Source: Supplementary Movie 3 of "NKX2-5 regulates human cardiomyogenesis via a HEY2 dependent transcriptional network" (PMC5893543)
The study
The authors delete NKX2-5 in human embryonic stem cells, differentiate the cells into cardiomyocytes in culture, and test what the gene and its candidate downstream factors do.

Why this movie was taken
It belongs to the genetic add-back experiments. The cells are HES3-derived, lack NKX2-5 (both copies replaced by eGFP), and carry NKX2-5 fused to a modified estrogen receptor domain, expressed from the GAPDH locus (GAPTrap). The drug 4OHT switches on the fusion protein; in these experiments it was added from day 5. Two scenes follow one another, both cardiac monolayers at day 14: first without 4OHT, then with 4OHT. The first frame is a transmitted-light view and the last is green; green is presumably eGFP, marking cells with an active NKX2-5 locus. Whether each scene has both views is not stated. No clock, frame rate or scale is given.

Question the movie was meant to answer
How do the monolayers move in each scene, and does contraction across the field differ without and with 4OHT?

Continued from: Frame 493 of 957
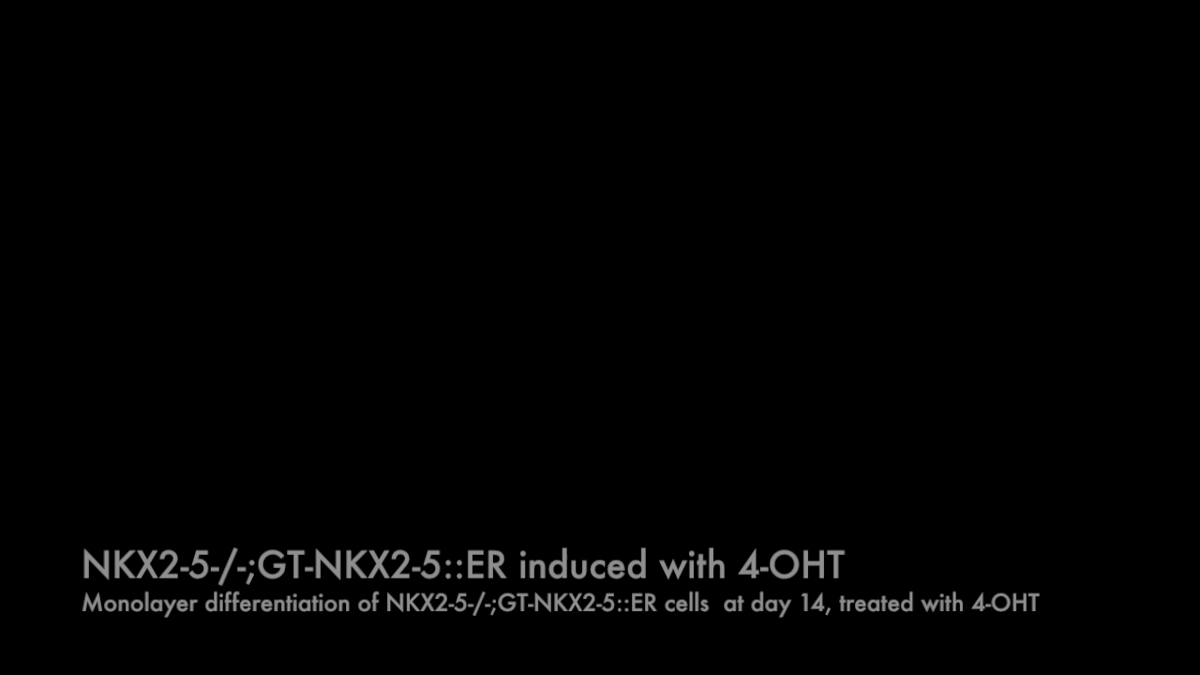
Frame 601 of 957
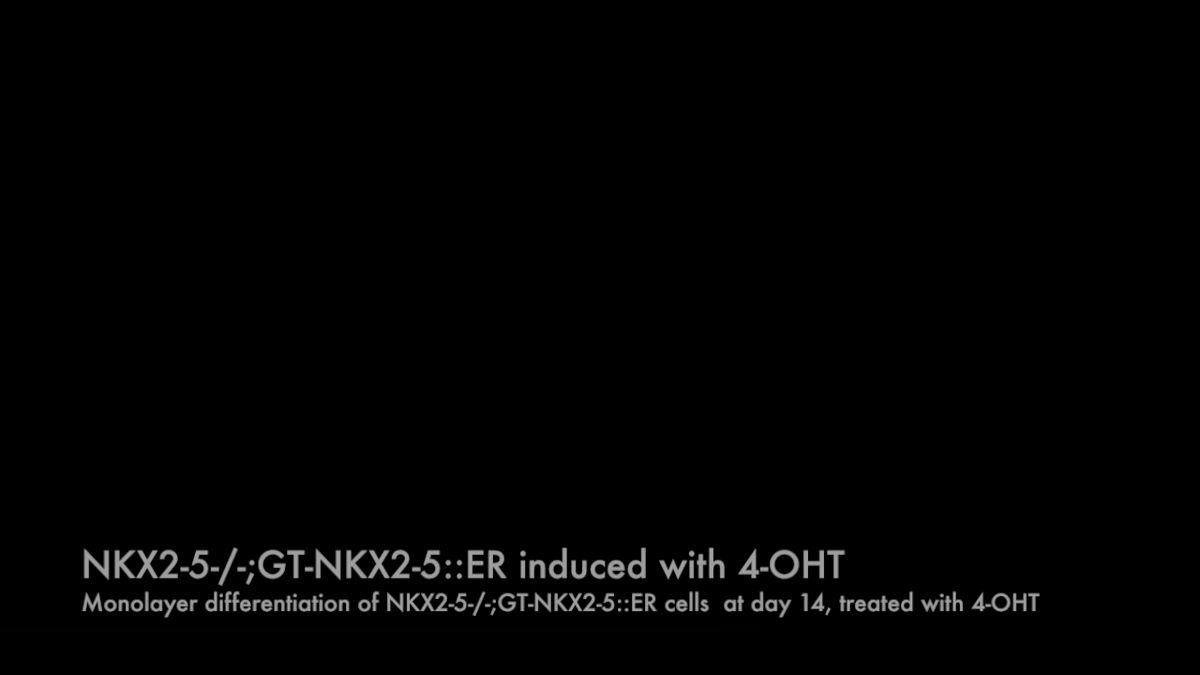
The treated cells still cannot be seen: the 4OHT title has held and is now dimming, so this interval adds nothing about contraction, coupling or eGFP, and the comparison with the weakly beating untreated sheet remains open.

When the sheet appears, its gaps and any strands across them will be the best gauges of force. If restored NKX2-5 activity lets the cells shorten and pull together, gap edges should move farther than the slight shifts seen without drug and then return, in better order across the field. A change in eGFP brightness would be a poorer guide. NKX2-5 may feed back on its own locus, so the active fusion could raise or lower eGFP without any change in the number of cardiac cells or in how hard they contract.

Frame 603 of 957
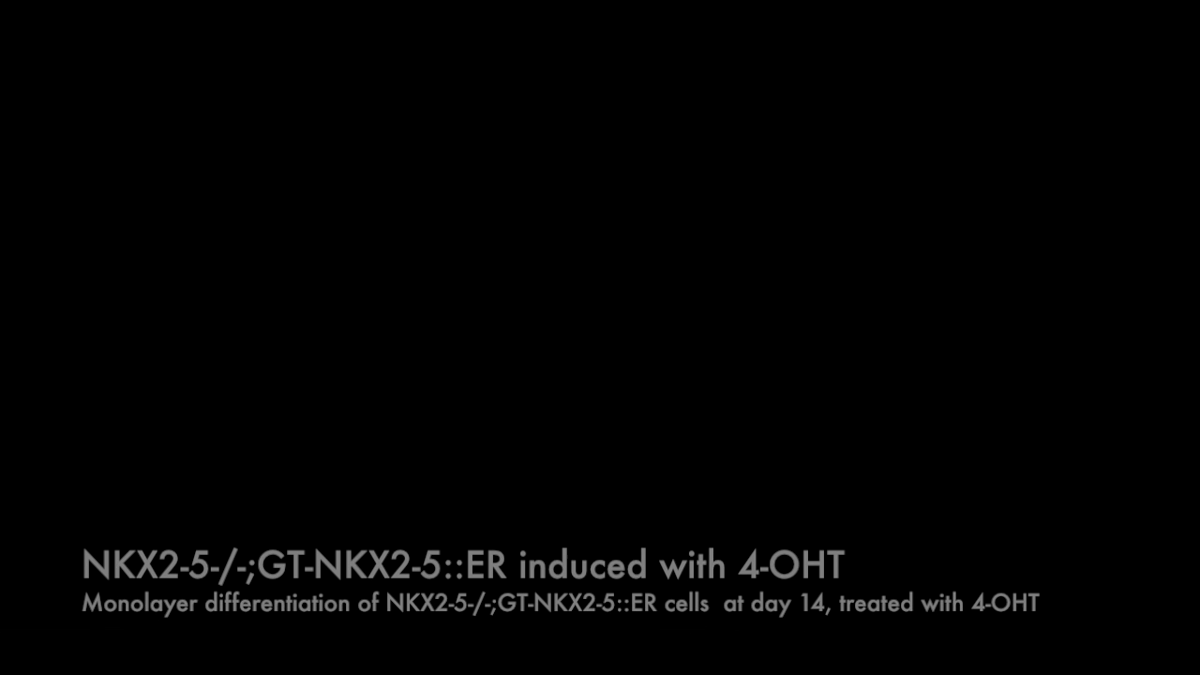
The 4OHT-treated cells remain hidden while their title fades, so this interval shows nothing about their contraction, coupling or eGFP, and the untreated sheet's weak, broken waves still have no comparison.

One thing to watch for is timing across the sheet. Conduction in a human embryonic stem-cell-derived heart monolayer was measured at about 35 millimetres per second at day 18 and rose with maturation (PMC5339708), so excitation crosses a millimetre in about three hundredths of a second and a small field seems to shorten almost at once. Near-simultaneous movement of distant regions in the treated cells would suggest good electrical coupling, while a clear lag would point to slow conduction. Movement alone could mislead, however, because a strongly contracting patch can drag passive neighbours through their adhesive junctions without exciting them.

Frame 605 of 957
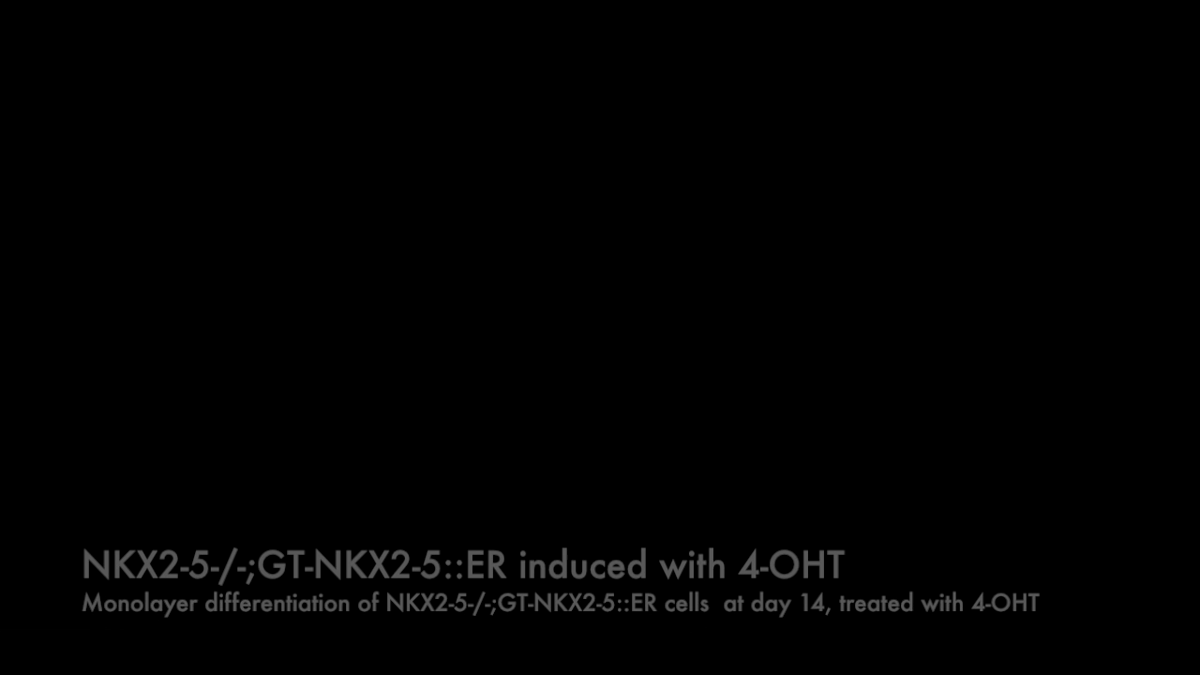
The treated cells are still out of view behind their fading title, so nothing can yet be said about their contraction, coupling or eGFP, and the untreated sheet's weak, broken beat remains without a comparison.

I raised the drug itself as a possible cause of any difference. In other work, tamoxifen compounds at high doses can block some cardiac ion channels, which would more likely weaken or distort beating. They can also help: in human stem-cell-derived cardiomyocytes from muscular dystrophy lines, long 4OHT treatment slowed the beat, and it speeded contraction and improved calcium handling in single cells (PMC8933505). Stronger or slower beating in the treated sheet would therefore fit the freed NKX2-5 fusion but would not by itself rule out a direct drug effect. The cleanest check would be null cells without the fusion given the same 4OHT, which this two-scene movie is not described as including.

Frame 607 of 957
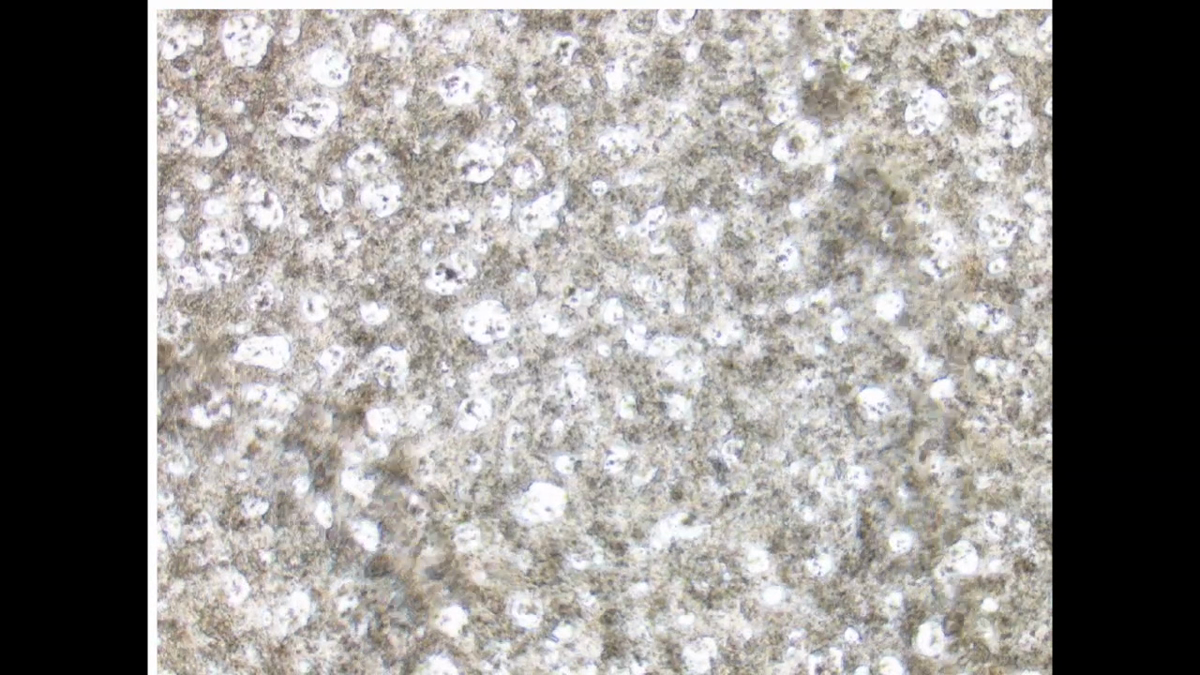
The 4OHT-treated cells have now come into view, and they too have formed a dense, nearly continuous sheet with many rounded, speck-holding gaps. The two cultures therefore share much the same architecture at day 14: neither lacking NKX2-5 activity nor probably having it restored from day 5 decides whether cells survive and pack into a layer. Any difference in beating would then be harder to blame on a missing or broken sheet, and would point more toward excitation, sarcomeres or coupling within it.

This sheet also has broad, dark, smeared bands, unlike the crisper granular layer around them. They may be thicker or raised ridges, perhaps where cells have pulled the layer together. They could equally be parts caught while moving, or blur from video compression at the cut. With only one view of the treated cells so far, contraction cannot be judged, and transmitted light does not show how many use the NKX2-5 locus.

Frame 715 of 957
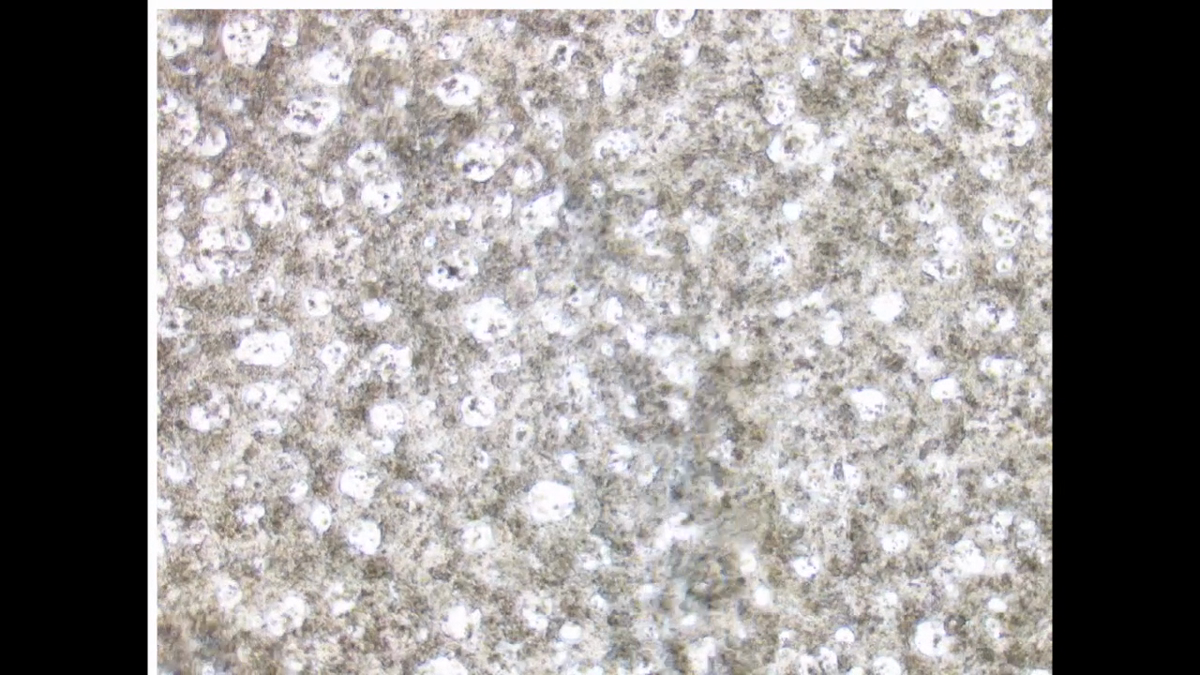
The 4OHT-treated sheet is contracting strongly, in repeated waves of shortening that pass from cell to cell. Curved bands of smeared texture sweep smoothly outward from one corner of the field, while the layer they leave returns to its crisp, granular state. Gaps are pulled as a band passes and then come back. The bands are therefore not fixed ridges, or blur limited to the cut, though compression may exaggerate their smearing.

A new wave comes about every 42 frames, so between two and three pass here. Tissue moves roughly 0.7% of the field's width, three to four times as far as without drug, and neighbouring cells follow one common front where the untreated sheet had small fronts in several directions. The beat is also less frequent than the untreated cycle of about 30 frames, if both scenes play at the same speed. A second front often enters before the first has left, so the field does not shorten all at once; slow conduction, rapid firing or re-entry could explain this. The contrast fits restored NKX2-5 activity supporting force and orderly relay of excitation, but cannot show which step was rescued.

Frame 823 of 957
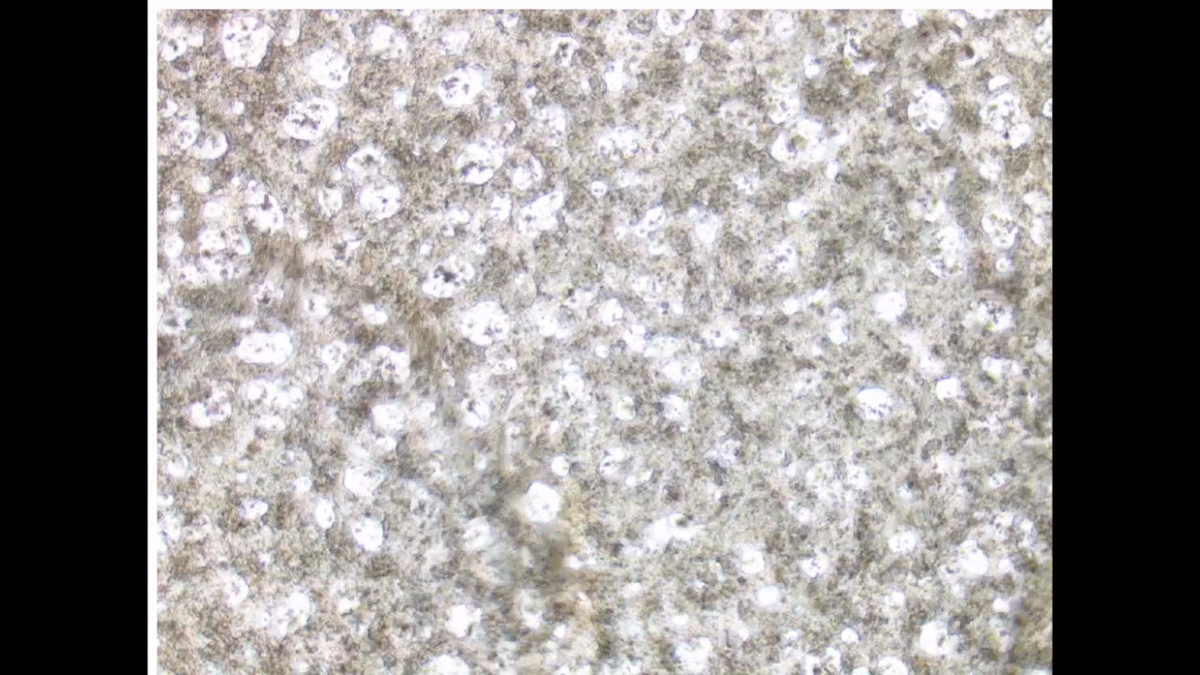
The 4OHT-treated sheet keeps contracting as a train of travelling waves, one about every 42 frames. Each narrow curved front moves steadily outward from the same corner, and the layer it leaves turns crisp again. Successive fronts lie about half a field apart, so one crosses the middle while two share opposite sides at other moments. They are waves from one rhythmic source, not independently beating patches. That source probably lies at or beyond the corner, since no focus or rotating centre is visible within the field; a pacemaker group or re-entry could each do this.

Gaps beside a front move slightly and return, so cells shorten locally and the attached layer recoils. Such long, ordered fronts imply excitation relayed through working cell contacts over the whole field. The untreated sheet relayed excitation too, but in short, broken fronts with much less pull. The fronts' close spacing still suggests slow conduction, rapid firing, or both. This supports stronger and better-ordered beating, though not field-wide simultaneous contraction.

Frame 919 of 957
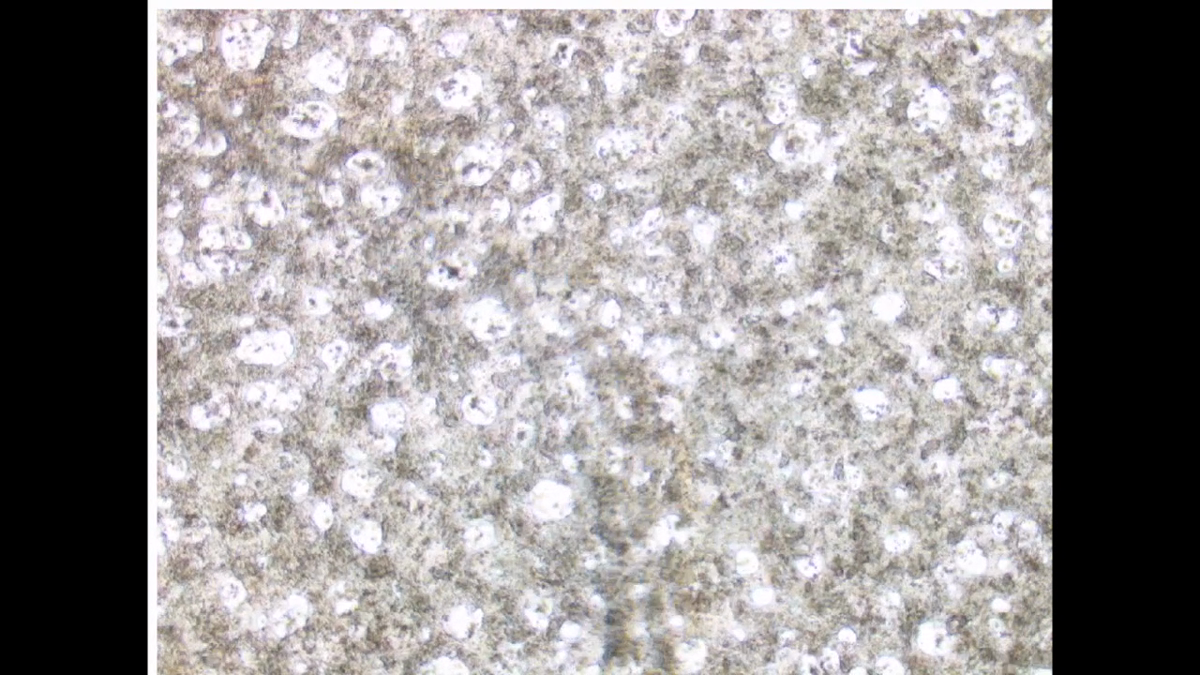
The 4OHT-treated sheet keeps a steady beat, relayed as curved waves of shortening. A little over two beats pass, still about 42 frames apart, as expected from one regular source. Each front is an arc bowed away from the same corner and spreads outward from it, with the next front entering behind before the last has left. A front needs nearly two beat periods to cross the field. This favours spread from a pacemaker or re-entry circuit at or beyond that corner, though without a time scale true speed and beat rate remain unknown.

A large gap near the middle shifts toward the front as it approaches, then the other way once the front lies beyond, before drifting back. Shortening cells therefore probably pull relaxed neighbours through adhesive contacts, and the attached layer recoils. Without 4OHT, gaps shifted only about a quarter as far. This supports NKX2-5 activity restoring force and the ordered relay of excitation, but does not separate sarcomere, calcium or gap-junction repair.

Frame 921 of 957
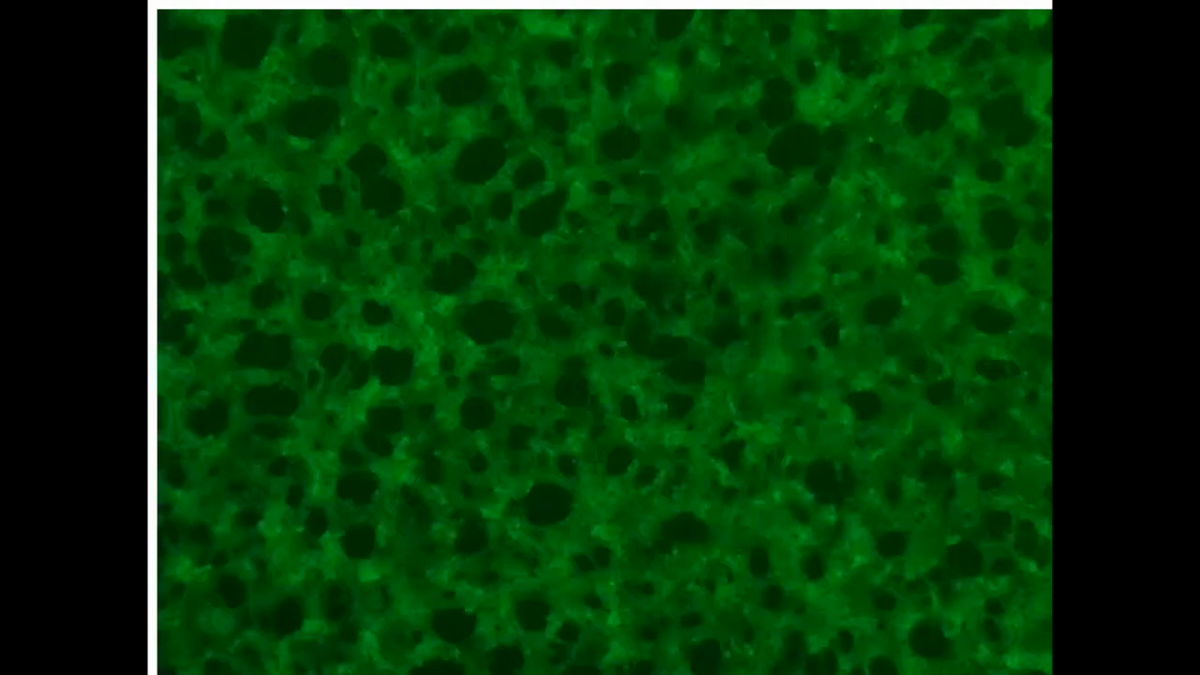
The beating sheet is made largely of cells with an active NKX2-5 locus: eGFP fills the layer almost continuously between the same gaps, now in fluorescence rather than transmitted light. The cells have not just switched on the locus, and a change of view cannot show a beat.

The untreated sheet was similarly rich in eGFP, with gaps taking up a little under a fifth of each field, so a large difference in the share of cardiac-committed cells is an unlikely reason for its weak, broken beat. Restored NKX2-5 activity more probably acts within such cells, on their excitation, sarcomeres or coupling, though indirect effects remain possible. Brightness cannot be compared safely, because exposure is unknown.

The eGFP-positive cells form a connected network, a plausible path for the contraction waves. Because the gaps lack eGFP, excitation probably has to detour around them, which could contribute to slow conduction. The specks inside them also lack clear eGFP, so they are probably debris or non-cardiac cells.

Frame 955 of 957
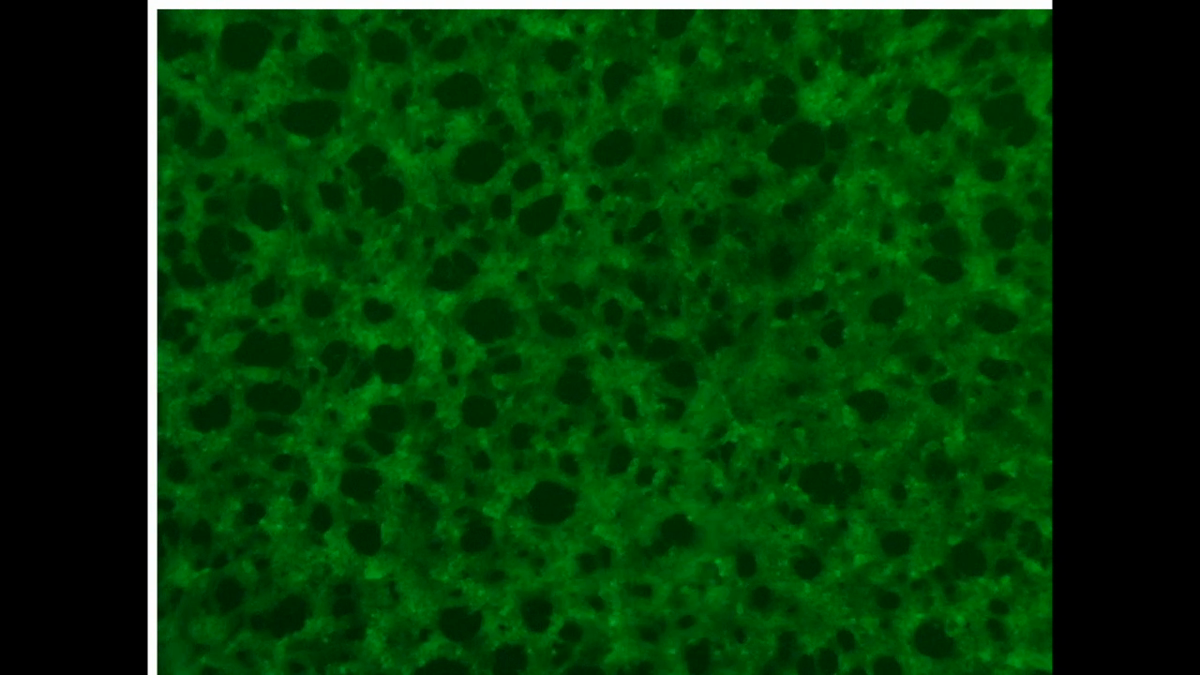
The eGFP-positive sheet is itself beating, so cells using the NKX2-5 locus are part of the tissue that shortens, not just present alongside it. Around the largest gap in the area that changed most, the cells first draw it toward neighbouring gaps on one side, while those gaps shift the opposite way to meet it. The layer between is therefore probably shortening. The large gap then narrows and moves back, and by the end it is wide again near its starting place, as expected if contraction passes across it and the attached tissue recoils.

Some neighbouring gaps remain displaced, so the whole field is not in the same phase, which fits the earlier waves; about one beat passes. In the matching eGFP view without 4OHT, gaps also shifted in rhythm, but only about a quarter as far and in broken patterns. The contrast supports restored NKX2-5 activity strengthening force and its ordered spread among committed cardiac cells. Movement still cannot tell which cells pull and which are dragged, or whether calcium handling, sarcomeres or gap junctions were repaired.

